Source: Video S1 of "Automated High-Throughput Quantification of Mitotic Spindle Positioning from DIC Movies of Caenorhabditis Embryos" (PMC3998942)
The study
The authors wrote an ImageJ macro that follows the two spindle poles (centrosomes) of nematode embryos in plain DIC movies, without fluorescent markers, and compare it with tracking by hand.

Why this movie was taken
It is the raw, unprocessed example of a wild-type C. elegans embryo (strain N2, untreated), filmed from the one-cell stage; the macro was also run on it. Single DIC view, no fluorescence; anterior pole to the left. The cytoplasm is filled with refringent yolk granules, so structures without granules (nuclei, mitotic spindle, centrosomes) appear as smooth areas. Embryos were mounted on agarose pads and generally recorded at 23°C with a 100× objective. The methods give one image every 0.5 s and 0.129 µm per pixel; many frames in this file are repeats. The printed clock runs from 0 to 667 s. No scale bar is mentioned for the movie.

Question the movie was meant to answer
Where are the nuclei, the spindle and its two poles in a wild-type embryo, and how do their positions change over time, as seen by DIC alone?

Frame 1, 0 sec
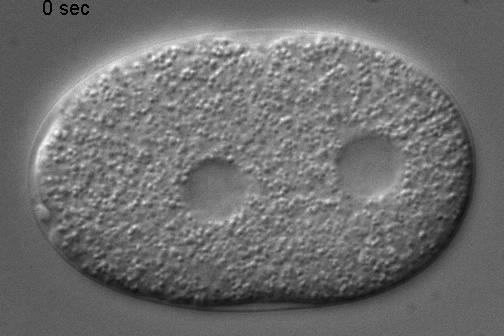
This is a one-cell *C. elegans* zygote, a single cytoplasm packed with yolk granules inside its eggshell. It holds two separate pronuclei, which exclude the yolk and so appear as smooth discs. The anterior one should be the oocyte's; the small body at the anterior end, probably a polar body, fits completed female meiosis there. The posterior one should be the sperm's, which normally also brings the centrosomes.

From other work, the sperm centrosomes trigger polarity: the actomyosin cortex contracts toward the anterior, separating anterior and posterior PAR proteins. Sperm-aster microtubules and dynein then draw the oocyte pronucleus to the male one, and the joined pair centres and rotates to set the spindle on the long axis. Stronger cortical pulling at the posterior displaces the spindle, so division yields a larger AB and a smaller P1. The movie probes these movements through granule-free areas alone.

Right now the zygote is in late pronuclear migration. The oocyte pronucleus already lies near mid-embryo, well away from the anterior pole, while the other sits in the posterior half. Shallow opposed indentations near mid-length are the pseudocleavage furrow, a sign of cortical contraction rather than cytokinesis, since no membrane separates the pronuclei. Centrosomes are not yet distinguishable, and no spindle has formed.

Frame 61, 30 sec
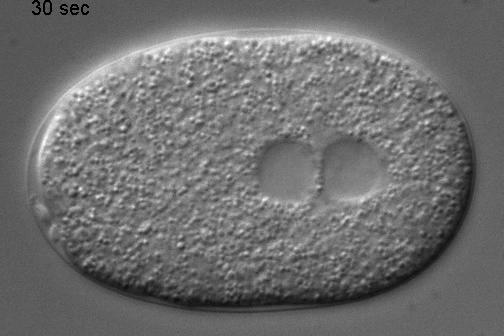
The oocyte pronucleus has completed its run to the sperm pronucleus, and the two now meet in the posterior half, about two-thirds of the way along the embryo. It covered roughly 16% of embryo length, fastest in the first 10 s and slower as the gap closed, while the sperm pronucleus advanced only about 4% toward the centre. This asymmetry fits capture by the sperm asters: in other work, dynein on the oocyte pronucleus walks toward the centrosomes, while the same asters begin centring the male pronucleus.

A thin row of yolk granules still separates the pronuclei, so they are closely apposed but not merged. Small granule-poor patches now flank their junction on both sides, probably the centrosomes with their asters, lying across the long axis and not yet rotated.

The pseudocleavage furrow has largely relaxed, its sharper indentation disappearing within about 10 s, so cortical contraction is easing as the pronuclei meet.

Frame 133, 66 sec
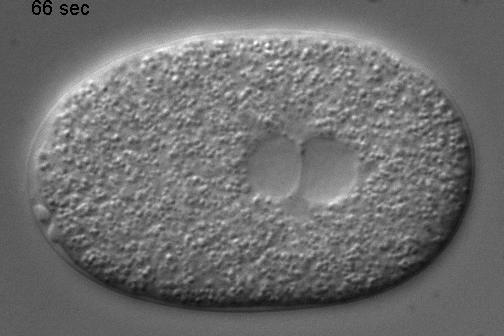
The pronuclei press together and, as a pair, begin centring. Their junction moves from about 65% to 61% of embryo length from the anterior pole. The sperm pronucleus advances steadily, by about 5%, while the oocyte pronucleus first holds its place and then, from about 42 s, drifts anteriorly by about 3%. It has thus reversed its earlier posterior run, as expected if it now travels with the asters it was drawn to.

The yolk granules between them are mostly squeezed out by about 42 s, leaving a few at one end of the junction. The facing envelopes flatten into a shared boundary, which remains visible, so the two nuclei have not mixed their contents. Dynein drawing both envelopes toward the centrosomes probably compresses them.

Granule-poor patches persist at both ends of this boundary, so the presumed centrosome axis is still nearly transverse, with no clear rotation. In other work, dynein pulling along aster microtubules in the cytoplasm contributes to centring. The pseudocleavage indentations have now smoothed out.

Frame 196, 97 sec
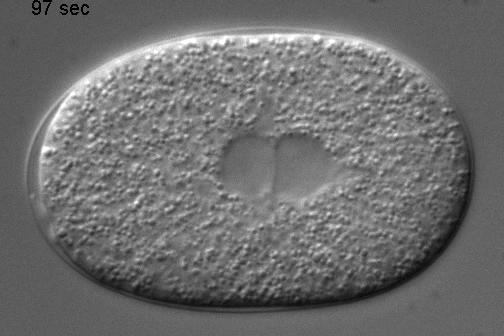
The joined pronuclei keep centring and speed up. Their shared boundary moves from about 61% to 55% of embryo length from the anterior pole, with most of that advance after about 82 s. Both nuclei travel together, so forces on the centrosome–pronuclear complex probably carry them as one unit. Dynein pulling on aster microtubules through the cytoplasm is a likely source, although these frames cannot separate it from cortical pulling.

From about 82 to 91 s the boundary tilts modestly, perhaps the first rocking of the complex, but it looks transverse again at 97 s, so sustained rotation is not established. Granule-poor patches beside the boundary still mark probable centrosomes.

The sperm pronucleus now tapers posteriorly into a granule-poor streak. Microtubule pulling could draw out its envelope, but the focal plane apparently shifts after 91 s, with the polar body fading too, so the taper may be a newly exposed section. The boundary between the nuclei persists, and no spindle is visible.

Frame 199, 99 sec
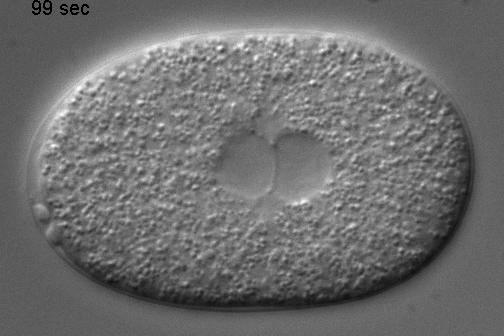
The pronuclear pair has not measurably moved in these two seconds; its shared boundary remains at about 55% of embryo length. The abrupt change is a return to another focal plane, with the polar body, or a pair of small bodies, sharp again at the anterior end.

At this depth the sperm pronucleus has a rounded posterior edge, so the taper I described at 97 s was most likely a feature of a different optical section. Such a quick loss argues against the whole nucleus having been drawn out, though a local extension at another depth remains possible.

The two nuclei are similar in size and still separated by their envelopes, with the oocyte pronucleus bulging slightly into its partner. Granule-poor wedges fill the notches at both ends of the boundary, where asters probably exclude yolk around the centrosomes. This strengthens the reading of a nearly transverse centrosome axis: centring is well advanced, but sustained rotation has yet to show.

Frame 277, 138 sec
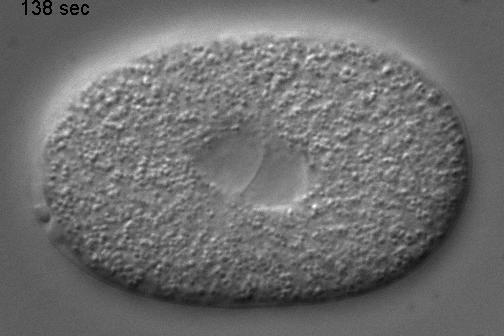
The pronuclear pair reaches mid-embryo and begins to turn. The boundary between the nuclei moves from about 55% to 49% of embryo length from the anterior pole, mostly before about 124 s, so centring is nearly complete.

The boundary tilts by roughly 25–30° by 112 s, swings most of the way back by 118 s, then tilts again in the same sense, staying some 25–30° off transverse from 132 to 138 s. The line through the two nuclei tilts too, so the complex is turning as a unit rather than only its envelopes deforming. This rocking suggests opposing pulls on the two asters, probably by dynein, with the balance shifting repeatedly. If the centrosomes still sit at the ends of the boundary, one is heading posteriorly and the other anteriorly, as spindle alignment requires, but most of the quarter-turn remains.

The envelopes still exclude yolk and the boundary persists, so mitotic breakdown is not evident. The nuclei's more angular outline at 138 s could reflect pulling, but the focal plane has also shifted.

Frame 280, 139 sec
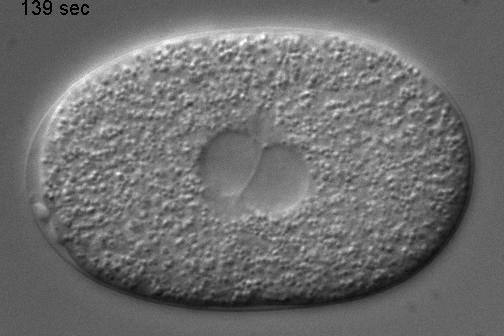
The pronuclear pair holds its position and tilt over this second. The boundary between the nuclei stays near 49% of embryo length and roughly 25–30° off transverse, so the turn seen at 138 s is not just an effect of the focal plane, which has shifted again.

In this sharper section both pronuclei have smooth, rounded outlines. The angular shape I noted at 138 s therefore came mostly from the optical section rather than from pulling on the envelopes. Both envelopes still exclude yolk and the boundary is continuous, so nuclear breakdown is not evident.

Granule-poor areas lie in the notches at both ends of the boundary, probably where asters keep yolk away from the centrosomes. The line joining them leans about 20° from transverse, in the same sense as the boundary. This supports centrosomes and nuclei turning as one complex, with most of the rotation onto the long axis still to come.

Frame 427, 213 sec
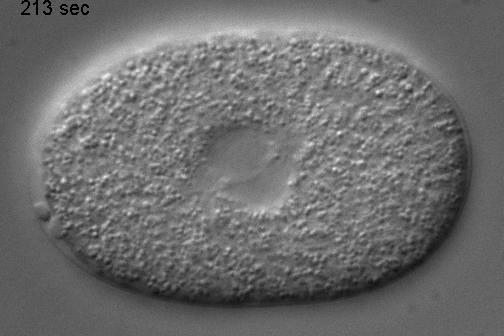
The centrosome–pronuclear complex now makes most of its turn toward the long axis while staying near mid-embryo. The boundary between the pronuclei swings from about 30° off transverse to about 40° by 151 s, pauses until about 175 s with at most a small dip of a few degrees near 165 s, then reaches roughly 60° by 189 s and holds there. The large reversal of the earlier rocking is not repeated. Granule-poor areas at the boundary's ends, the presumed centrosomes, turn with it, one now lying toward the anterior and the other toward the posterior. Dynein pulling on the two asters in opposite directions would produce this torque, which brings the future spindle closer to the polarity axis.

The sperm pronucleus becomes more angular from about 189 s, and by 213 s both nuclear outlines are indistinct and the boundary fainter and uneven. In other work, aster microtubules draw the envelopes out near the centrosomes as they become permeable, so this may be the start of envelope breakdown [PMC8956289], but a focal shift at 213 s blurs edges too. The smooth area has lost little of its width so far, the boundary is still traceable, and no spindle is visible.

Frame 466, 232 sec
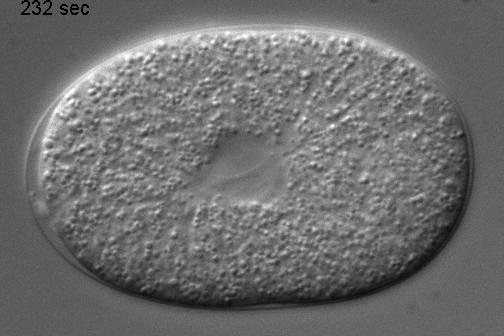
The zygote is probably passing through nuclear envelope breakdown as its mitotic asters become prominent. The smooth area of the two pronuclei starts to shrink at about 217–220 s, and by 232 s it is roughly a fifth narrower across the embryo than at 213–217 s, with angular, poorly defined outer edges. The loss is steady across frames, so the small focal shifts in this interval cannot explain it alone. Leakage of nuclear contents as the envelopes become permeable, and microtubules entering the nuclear space, would cause this; in other work the pronuclear area falls soon after permeabilization [PMC8956289]. The boundary between the nuclei remains visible, consistent with the same work, in which the membranes between the pronuclei outlast initial permeabilization.

From 219 s, yolk granules line up in rows radiating from the posterior end of the boundary, most clearly by 232 s, with fainter rows near the anterior end. Microtubules of growing asters probably align them, which strengthens the placement of the centrosomes there.

The complex stays near mid-embryo, and its boundary turns slightly closer to the long axis, to about 65° off transverse. Sharper sections at 219–223 s show that part of the blur at 213 s was focal. No spindle is distinguishable yet.

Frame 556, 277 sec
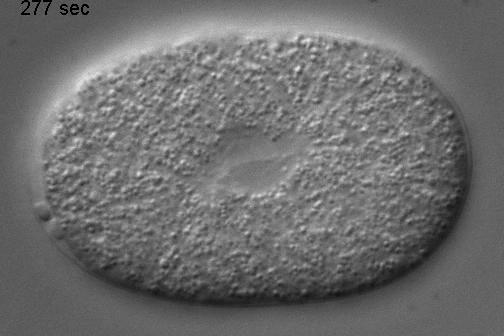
The zygote is probably moving from envelope breakdown into spindle assembly, with the pronuclear complex still held near mid-embryo. The smooth nuclear area finishes most of its shrinkage early in this interval: it narrows across the embryo by only about another 5% by 240 s, then keeps nearly the same width through 276 s. The fast loss seen up to 232 s was therefore most of the change. A lasting remnant fits the semi-open mitosis known from other work, in which the envelope only partly breaks down while microtubules enter the nuclear space [PMC8956289].

The boundary between the pronuclei remains traceable at 270 s, so at least some of the membrane between them probably persists. At 277 s the smooth area looks almond-shaped, tapering toward both presumed centrosomes. An early spindle between them would fit, but the focal plane also shifts then, so the taper alone cannot establish one.

Yolk rows continue to radiate from the complex, now more evident toward the anterior cortex, consistent with growing aster microtubules. The boundary lies about 65–75° off transverse, showing at most slight further rotation. The posterior displacement expected from asymmetric cortical pulling is not yet apparent.

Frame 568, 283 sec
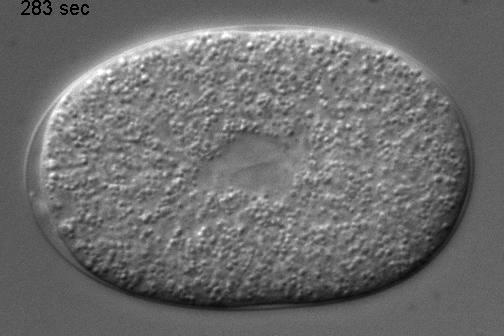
The zygote still appears to be between envelope breakdown and spindle assembly, and six seconds bring no measurable movement. The smooth nuclear area remains near mid-embryo, and the boundary within it lies about 70–75° off transverse. Rotation therefore seems nearly complete, with posterior displacement not yet begun.

The main change is a focal shift, mostly after about 280 s, that brings the anterior cell surface and its gap from the eggshell into sharp view. In this section the smooth area is broader and more rounded, so the almond shape I noted at 277 s depended largely on depth and is not good evidence for an early spindle.

The boundary persists as a short, faint line, while yolk granules edge the smooth area without a clear envelope outline. This fits other work in which membranes between the pronuclei outlast the permeabilized outer envelope, though the line's shortening may also be focal. Yolk rows still reach the anterior cortex, as expected if aster microtubules extend there.

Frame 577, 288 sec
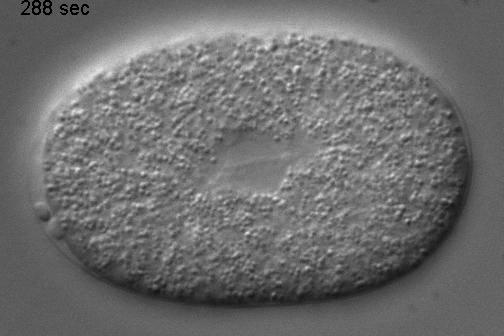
The zygote remains between envelope breakdown and spindle assembly, with the nuclear complex still held near mid-embryo and no measurable displacement in five seconds. The focal plane changes again, bringing the polar body back into sharp view. At this depth the boundary between the pronuclei is long and continuous, running almost to the posterior presumed centrosome, so its shortness at 283 s was mainly focal rather than loss of membrane.

The boundary lies about 75–80° off transverse, so the complex is nearly aligned with the long axis, although the small difference from 283 s could come from depth. The smooth area is angular and drawn toward both presumed centrosomes, and its posterior corner opens into a granule-poor streak with yolk lined up beside it, as expected where aster microtubules exclude and align granules. Spindle microtubules may be forming along this axis, but the persisting line is more simply explained by the remaining pronuclear membranes, and no distinct spindle is resolved.

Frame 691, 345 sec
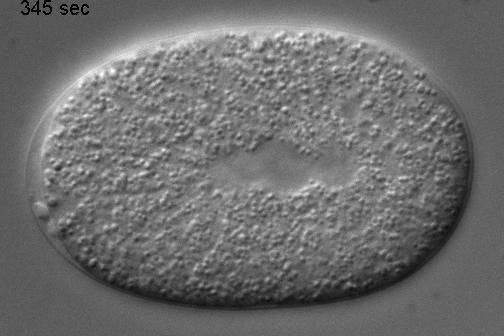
The zygote assembles its mitotic spindle and begins shifting it posteriorly. The pronuclear boundary fades from about 307 s, leaves only faint traces at 316 s, and is no longer traceable as a continuous line by 325 s, so the remaining membranes are probably being dismantled. In other work, the membranes between the pronuclei part about 30 s before anaphase, once the chromosomes have aligned [PMC8956289]. The smooth area lengthens modestly along the embryo axis and narrows, ending with a rounded posterior lobe that probably marks a centrosome. This is the first convincing spindle outline, although individual chromosomes are not resolved.

From about 310 s both ends of the spindle region move posteriorly, the anterior end by 4–5% of embryo length and the posterior end by about 8%, to 73%. Its centre shifts from about 50% to 56%, while the distance between the poles stays near 12 µm until about 340 s. The spindle is thus carried as a whole before it elongates much. Stronger dynein-dependent pulling at the posterior cortex is the likely cause, as in other work on one-cell embryos. The axis leans 12–17° until about 320 s and straightens to within a few degrees by 345 s, although a focal shift then may exaggerate the end of it. No chromosome separation or cleavage furrow is visible, so this probably precedes anaphase.

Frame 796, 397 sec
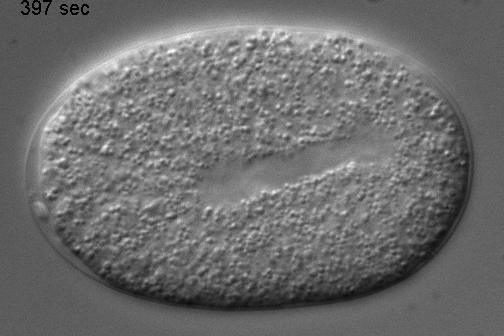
The zygote's spindle is now elongating and rocking, which probably marks entry into anaphase. Its posterior end advances from about 73% to 82% of embryo length, in two bursts that end near 358 s and 382 s, while its anterior end shifts only about 2% anteriorly. The poles separate from about 13 µm to 19 µm, and the smooth spindle region lengthens from roughly a third to 45% of the embryo and narrows, with its centre moving to about 60%. The poles are thus being drawn apart while the whole spindle shifts posteriorly, as expected if cortical dynein pulls harder on the posterior aster.

The spindle stays near-longitudinal until about 370 s. Its posterior pole then swings to one side by about 377 s, to the other by 387 s, and back by 397 s, tilting the axis 10–15° each way, so each swing takes 10–12 s. The anterior pole counter-swings less. In other work, such rocking arises as cortical force generators on opposite sides alternately engage and release astral microtubules, with larger swings at the posterior.

Chromosomes remain unresolved, so their separation is inferred, and no cleavage furrow is visible.

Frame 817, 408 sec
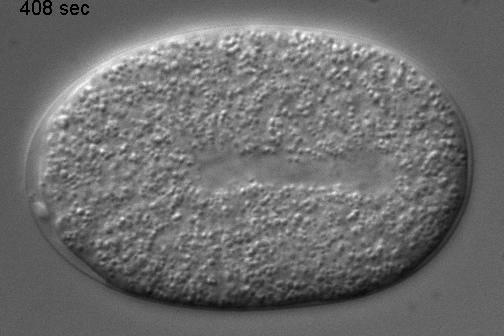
The zygote's spindle pauses at one extreme of its rocking, then swings back to lie almost on the long axis. Its tilt stays near 15° until about 400 s, falls to roughly half by 404 s and is close to zero by 407–408 s. The posterior pole crosses about 10% of embryo width while the anterior pole counter-moves by about 6%, so the spindle mostly pivots rather than shifting sideways. A changed balance of dynein pulling between opposite lateral cortices would explain this, perhaps with microtubules and cytoplasm pushing the aster back toward the centre.

This return to alignment takes about 8 s, against 5–6 s for the two before it, but it starts from the largest tilt so far and includes a short pause. Rocking therefore continues at nearly its earlier pace, with no clear sign of weakening.

The smooth spindle region lengthens at most slightly, to about 46% of embryo length, and its posterior end stays near 82–83%, so posterior displacement has largely stalled. Chromosome separation remains unresolved, and no cleavage furrow is visible.

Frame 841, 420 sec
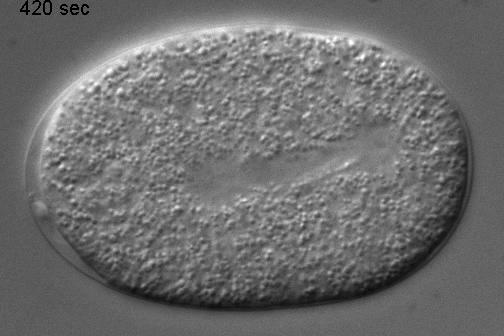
The zygote's spindle keeps rocking, so the anterior and posterior poles are still under strong lateral pulling. It leans slightly past the long axis, by about 5° at 411 s, turns back, passes through alignment at about 415 s and reaches a tilt of roughly 12–14° the other way by 420 s. The posterior pole covers about 10% of embryo width and the anterior pole counter-moves by about half that. The extremes still follow each other about 12 s apart, but the swings are lopsided: the lean at 411 s is about half the 10° reached on that side at 387 s. A steady rhythm with uneven swings would fit opposite groups of cortical dynein units that still alternate but pull unequally, though the frames cannot show this.

The smooth region lengthens modestly, to about 50% of embryo length, mainly at its anterior end. Both ends are now broader than the middle, consistent with anaphase spindle poles and their asters excluding yolk. A straight ridge along the posterior flank is probably the spindle's edge. Chromosomes remain unresolved, and no cleavage furrow is visible.

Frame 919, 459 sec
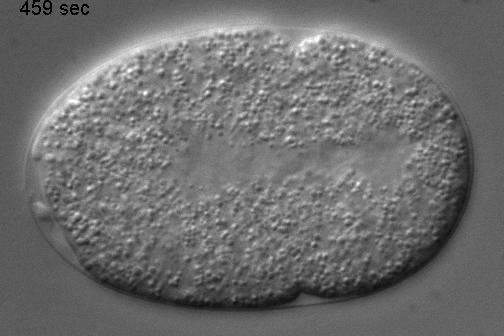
The zygote begins cytokinesis while its anaphase spindle keeps elongating and its rocking weakens. Opposed indentations are clear on both flanks by about 445 s and deepen to roughly 5% of embryo width per side by 459 s. They lie about 60% of the way from the anterior pole, close to the middle of the displaced spindle. This position fits spindle-directed furrowing: in other work, astral and midzone microtubules locally activate RhoA, which assembles the contractile actomyosin ring. If completed here, the cut would make anterior AB larger than P1.

The smooth spindle region lengthens from about 50% to 56% of embryo length, with both ends advancing toward their poles. Its ends stay broad and blunt, as expected if the pole regions are expanding under cortical pulling.

The spindle holds its 12–13° tilt until about 426 s, nears alignment by 433–439 s, leans back to about 10° by 453 s, then partly realigns. It barely crosses the axis, so lateral pulling is probably becoming weaker or more balanced. Chromosomes remain unresolved.

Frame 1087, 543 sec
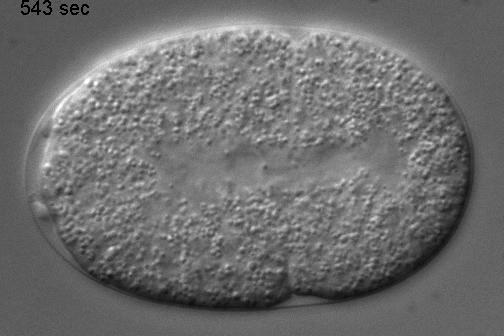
The zygote is partitioning its cytoplasm, with the furrow advancing inward while spindle rocking dwindles to a few degrees and stops. The open notches deepen until about 487 s. From about 501 s their lips close up and thin lines extend inward, first clear on one flank and by 514 s on the other. These lines are probably paired new membranes drawn in behind the actomyosin ring. By 543 s the line below the deeper notch reaches about a quarter of embryo width. The opposite one is fainter and reaches nearly a fifth. The smooth spindle region still crosses the division plane, so the daughters remain connected.

The furrow stays about 60% from the anterior pole, consistent with a larger AB. The spindle lengthens slightly, mostly by its anterior end advancing about 4%, and keeps only a small tilt, suggesting lateral pulling is now weak or balanced. The anterior surface also stays drawn back from the eggshell, perhaps through cortical contraction, although focus may exaggerate the gap. From about 520–540 s faint curved edges appear on either side of the midzone, perhaps the first outlines of re-forming nuclei, but no closed disc can be made out.

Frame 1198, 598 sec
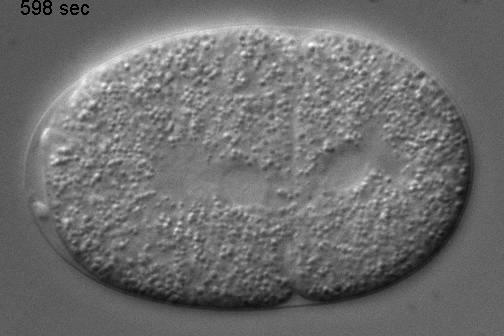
The zygote is becoming two cells, AB and P1, as the furrow cuts through the old spindle midzone and daughter nuclei re-form on either side. The membrane line on the flank I called fainter at 543 s now leads: it meets the spindle region by about 561 s, crosses it by 580 s and reaches roughly mid-width. The opposite line stalls near a quarter of the width until about 570 s and then creeps to about a third, so the ring closes off-centre. One side leading is common in this embryo and depends on anillin [PMC12013513]. Yolk granules enter the division plane from about 571 s, as expected if midzone microtubules are being compacted or dismantled. A continuous partition is not traceable across the whole width, so closure is uncertain, and abscission cannot be judged.

Both nuclei are suggested from about 571–576 s, P1's by an oval smooth area and AB's by a faint round one, and AB's is a distinct disc by 598 s. Both probably reflect envelopes rebuilding around decondensing chromosomes and excluding yolk. Granule-poor areas on their polar sides probably mark the centrosomes. The plane remains about 60% along the embryo, making AB larger.

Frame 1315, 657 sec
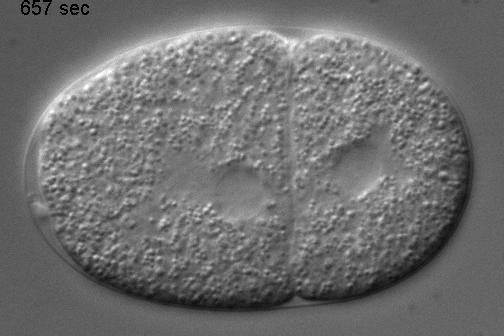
The embryo is now two cells, as far as this focal plane shows. AB and P1 are separated by a partition that becomes nearly continuous from about 618 s and runs from flank to flank by 657 s. This resolves my earlier doubt about closure here, but DIC cannot show whether the midbody has undergone abscission. The partition remains near 60% of embryo length, so AB is larger.

Both nuclei are growing. AB's disc widens from roughly 10% to 12% of embryo length and becomes rounder. P1's narrow oval becomes a broader disc, its centre shifting about 2–3% posteriorly as yolk fills the space it leaves near the partition. Nuclear import into re-formed envelopes and chromatin decondensation probably drive the swelling. Granule-poor areas remain on each nucleus's polar side, so the presumed centrosomes stay attached there, and they may draw P1's nucleus posteriorly.

AB's anterior fold smooths out by about 610 s, but its surface stays drawn back from the eggshell until about 645 s, with a granule-poor fringe beneath it for part of that time. Only then does it swell back toward the eggshell, by about 652 s, suggesting a late relaxation of the cortical contraction seen during cytokinesis.

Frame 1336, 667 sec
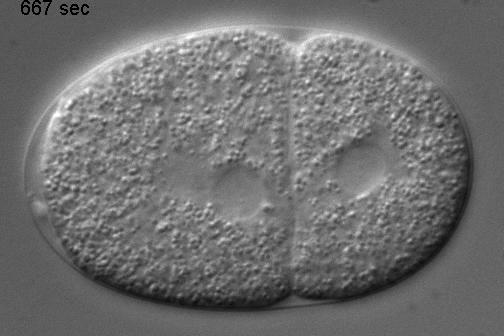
AB pulls its anterior surface away from the eggshell again, while the two-cell arrangement otherwise holds. From about 661 s the gap widens along the anterior flank opposite the polar body, with the cell edge retreating by roughly 1% of embryo length. AB's nucleus and partition stay in place, so this is a local change of the surface. A renewed actomyosin contraction of the anterior cortex is the likely cause, though a slight focal change could add to it. The relaxation I noted at 657 s was therefore not lasting.

Both nuclei keep their size within measurement, AB's near 12% of embryo length, but P1's outline becomes rounder and more complete, as expected of a re-formed envelope filling by nuclear import. A faint small feature lies inside each disc, perhaps chromatin or an early nucleolus. Granule-poor areas persist on the polar sides, so the presumed centrosomes remain beside their nuclei, and no new spindle has formed as the recording ends.

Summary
The zygote uses centrosomes and microtubules to join two pronuclei, align a spindle with its polarity axis and cut itself unequally. The oocyte pronucleus met the sperm pronucleus posteriorly by 30 s. The pair reached mid-embryo by about 124–138 s, rocked, then made most of its turn between 138 and 189 s. The nuclear area began shrinking at about 217–220 s, suggesting envelope breakdown, and had lost most of what it would lose by 240 s. The boundary between the pronuclei was lost by 325 s.

From about 310 s the spindle moved posteriorly as a whole, and its outline was convincing by 345 s. It then lengthened, and its posterior end swung widely between about 370 and 425 s, reversing about every 12 s, before the swings died down, as expected if cortical dynein pulls harder there. Furrows were clear by 445 s, at about 60% of embryo length. A complete partition was visible by 657 s, leaving a larger AB, a smaller P1 and a growing nucleus in each. Polarity proteins, motors and chromosomes were not visible, so the molecular causes come from other work.

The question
The movie answers the question for the most part. Pronuclear positions are clear from 0 to 213 s, with migration, meeting, centring and rotation, and daughter nuclei are clear from 598 to 667 s (0, 138 and 667 s show both ends). The spindle is clear as an elongated granule-free area from 345 s. Its centre moved from about 50% to 60% of embryo length by 397 s, and it tilted 12–14° at 420 s.

The poles themselves are inferred, from granule-poor areas and the spindle's ends. The authors' own tracking of this embryo starts only at about 283 s. It puts the poles about 12 µm apart from 303 to 340 s, 21 µm at 420 s and 25 µm by 500 s, so elongation begins near 349 s. The interval from about 213 to 325 s is the weakest: at 283 s the nuclear area is indistinct, and focal shifts changed its apparent shape.

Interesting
1. Without any marker, the nuclear area began shrinking about 130 s before the spindle elongated, and the boundary between the pronuclei vanished about 25–30 s before. With membrane and lamin reporters, the same order is known: permeabilization about 160 s before anaphase, the gap between pronuclei about 30 s before [PMC8956289]. DIC may therefore report both steps. My confidence is moderate, because the fading line could be partly focal. Filming DIC together with LEM-2 and lamin reporters in the same embryo would test it.

2. The pronuclear complex rotated in steps: it swung partly back at 112–118 s, then paused near 40° and 60°, with most turning after centring. The two movements may use partly separate forces. My confidence is moderate, since focus varied. Labelled centrosomes tracked in three dimensions, with and without GPR-1/2 depletion, would test this.

3. The leading side of the furrow appeared to switch: one side was ahead until about 543 s, then stalled near a quarter of the width while the other passed it and reached mid-width. Unilateral closure is known and depends on anillin [PMC12013513], but a switch could mean contractility shifts around the ring. My confidence is low, because a tilted ring or focal change could mimic it. End-on imaging of NMY-2::GFP, with anillin depletion, would tell.

